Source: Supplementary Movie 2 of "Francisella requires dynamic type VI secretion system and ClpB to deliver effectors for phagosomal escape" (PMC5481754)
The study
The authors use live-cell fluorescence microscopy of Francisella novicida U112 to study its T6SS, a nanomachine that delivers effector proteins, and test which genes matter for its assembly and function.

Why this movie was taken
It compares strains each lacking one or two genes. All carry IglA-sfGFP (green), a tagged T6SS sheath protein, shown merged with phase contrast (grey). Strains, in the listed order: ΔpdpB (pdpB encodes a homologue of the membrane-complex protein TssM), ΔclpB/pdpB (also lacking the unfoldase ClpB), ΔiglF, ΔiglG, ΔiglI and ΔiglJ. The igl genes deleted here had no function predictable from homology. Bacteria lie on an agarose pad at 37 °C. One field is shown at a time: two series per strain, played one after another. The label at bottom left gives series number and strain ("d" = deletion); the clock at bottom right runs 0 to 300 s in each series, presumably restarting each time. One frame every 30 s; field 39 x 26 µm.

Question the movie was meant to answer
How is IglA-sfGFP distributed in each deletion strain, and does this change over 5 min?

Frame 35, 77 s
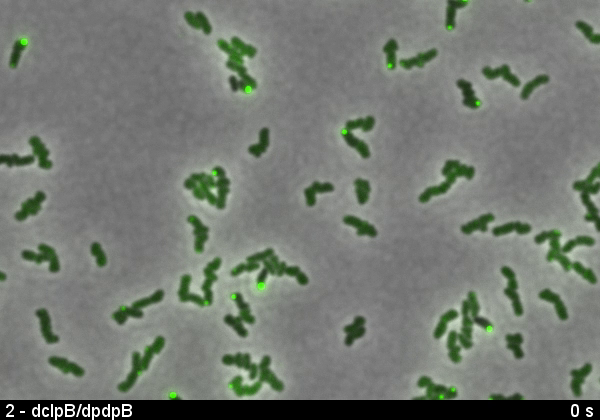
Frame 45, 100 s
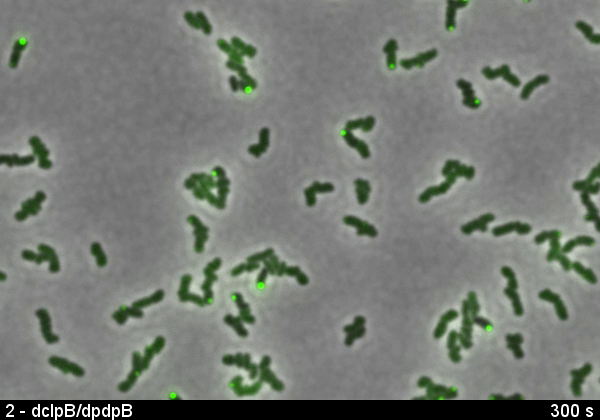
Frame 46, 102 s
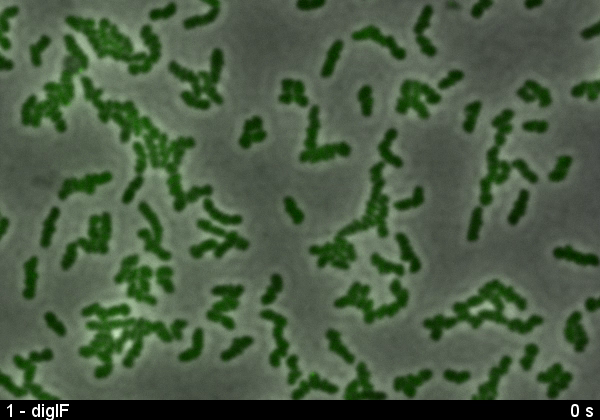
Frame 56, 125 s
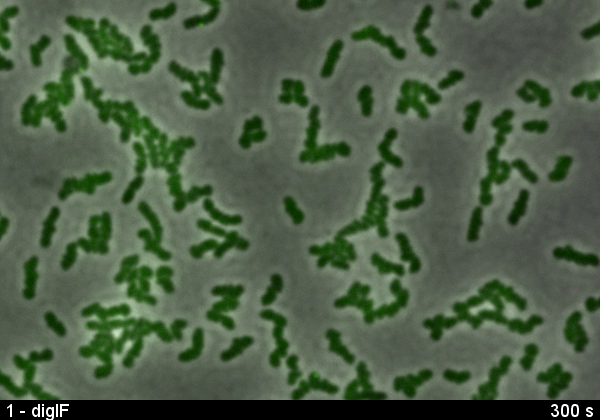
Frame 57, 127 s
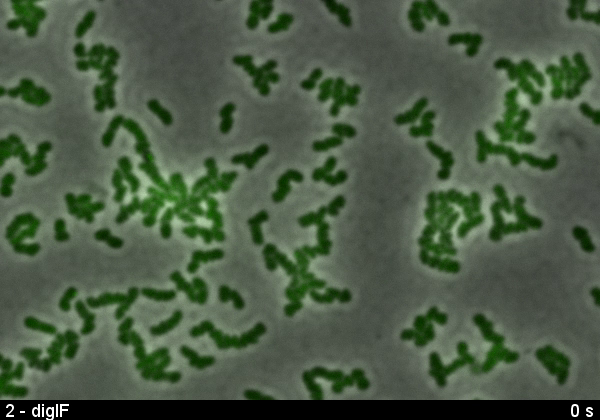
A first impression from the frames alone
An ΔiglF cell runs what looks like a full sheath cycle: rod growth, condensation and clearing. Seen: an initially diffuse cell gains an IglA-sfGFP focus by 30 s. The focus lengthens to a short rod (about 0.65 µm at 90 s), becomes a compact spot nearly twice as bright by 120-150 s, then loses most of its signal by 300 s. Known: this sequence is the signature of T6SS assembly, contraction and unfoldase recycling, and a review lists iglF as required for assembly. Inference: IglF raises the frequency of initiation and is not strictly required, because elongation and disassembly run at near wild-type pace once started. Contraction itself falls between samples, and this is one cell.

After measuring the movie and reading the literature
Rare sheath cycle without iglF, already reported
One bacterium lacking the iglF gene builds a rod of secretion-system sheath that shortens and then partly fades within five minutes; the paper already reports that about one in 400 such cells does this and draws the same main conclusion.

Untested first: nothing here shows the cell's genotype, effector delivery, ClpB, or why initiation is rare. ΔiglF appears in no other movie. The claim that disassembly runs at near wild-type pace did not survive measurement.

Francisella builds a contractile sheath from IglA, fires it and recycles it. The reader saw one ΔiglF cell apparently do all three and inferred that IglF promotes initiation without being indispensable.

The event is real: 1 of 2 ΔiglF events shows growth, the other only clearing. An evenly green cell gains a focus at 30 s that lengthens to about 0.55 µm by 90 s and is shorter and brighter by 120 s. Its own diffuse signal falls from 21 to 8 meanwhile, then returns to 14, while total cell signal holds within a few per cent and the touching neighbour is unchanged. That is subunits moving into and out of one structure. A static dot in the same field does not change. Clearing is incomplete: integrated excess falls 70%, but contrast only to 0.70 of its peak, and a dot remains.

A tracked scan of all twelve series finds exactly one strongly dynamic focus in each of the two ΔiglF and two ΔiglG series, and none in two each of ΔpdpB, ΔiglI, ΔiglJ and ΔclpB/pdpB, though one ΔpdpB field is too grainy to exclude weak events. Exchange with the cell's pool is clear in 2 of 4 events.

Against normal kinetics: wild-type spots halve in 36–96 s in 8 of 10 Movie 4 series, and two do not halve. The main ΔiglF spot had not halved after 120 s, and the other three foci needed roughly 90–150 s. ΔclpB spots do not halve in 10 of 10. Thirty-second sampling, four events and unmatched movies make slower clearing only a hint. Growth, about 4 nm/s, lies just below the paper's 5–15 nm/s.

The main inference is the authors' own. They report one dynamic assembly per 400 ΔiglF and 500 ΔiglG cells in five minutes, citing this movie, and suggest a role in efficient initiation. Figure 1 marks iglF accordingly; Figure 5 shows a still without an event. The abstract, movie title and later review shorten this to "required", which explains the apparent surprise. IglF binds the spike protein IglG, which fits, but does not test, a shared role.

Two cautions: under 1% wild-type contamination could give the same rate, though it must also explain ΔiglG; and the authors concede possible polar effects on iglG.

Verdict: a confirmed example of a reported result, with a single-cell pool budget as the only increment.

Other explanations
(1) Parental contaminant or revertant in the culture: not excluded, about 12%. For: no genotype marker, and at about one structure per three wild-type cells under 1% contamination would give this rate. Against: it must also explain both dIglG fields, and a designed deletion (primers) should not revert. 
(2) Drifting or refocusing aggregate: under 3%. The focus arises in a diffuse cell, lengthens, shortens, and exchanges signal with that cell; a static dot in the same field stays at 24-30. Persistent foci do exist in dIglI and dIglJ (3 examined, none cycles). For: the dot remains at 300 s. 
(3) Scaling, bleaching or drift: under 1%; field flat, shift at most 0.1 px. dIglI and dIglJ fields do bleach by about a quarter to a third, the dIglF fields do not. 
(4) Polar effect on iglG rather than loss of IglF: conceded by the authors. This affects which gene is responsible, not whether the event occurs.

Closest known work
PMC5481754 (source; opened): nearest; same strain, movie, rare events and initiation inference. What is left: one event's length and pool budget, and an unproven hint of slow clearing. 
PMC5924787 (review; opened at passages): says iglF, iglG, iglI, iglJ are required, omitting the rare events. 
PMC5014421 (opened at passages): IglG is PAAR-like and binds IglF, a putative effector; the passages read contain no dIglF sheath imaging. 
PMC3502320 (opened at passages): IglF fusion secreted in LVS; no such imaging in those passages. 
PMC4924876 (searched inside for three words, no match): no precedent drawn.

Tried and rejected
A fixed threshold missed the dim early rod; half-maximum shape was used. The first fixed-pixel scan gave false changes where spots move, so it was replaced by a tracked scan; even this gave one dClpB/PdpB spot at 12.4, a bright fluctuating static focus, so only ranges above 18 were counted. dPdpB series 2 is grainy (499 seeds), so a weak event there could be missed. 'Near wild-type pace' was dropped after the half-time test. Automatic cell counting failed in clumps; at an assumed 200-280 px per cell the two dIglF fields hold about 350-490 cells, so 2 events is the same order as the paper's 1 per 400, in fields the authors chose as representative.

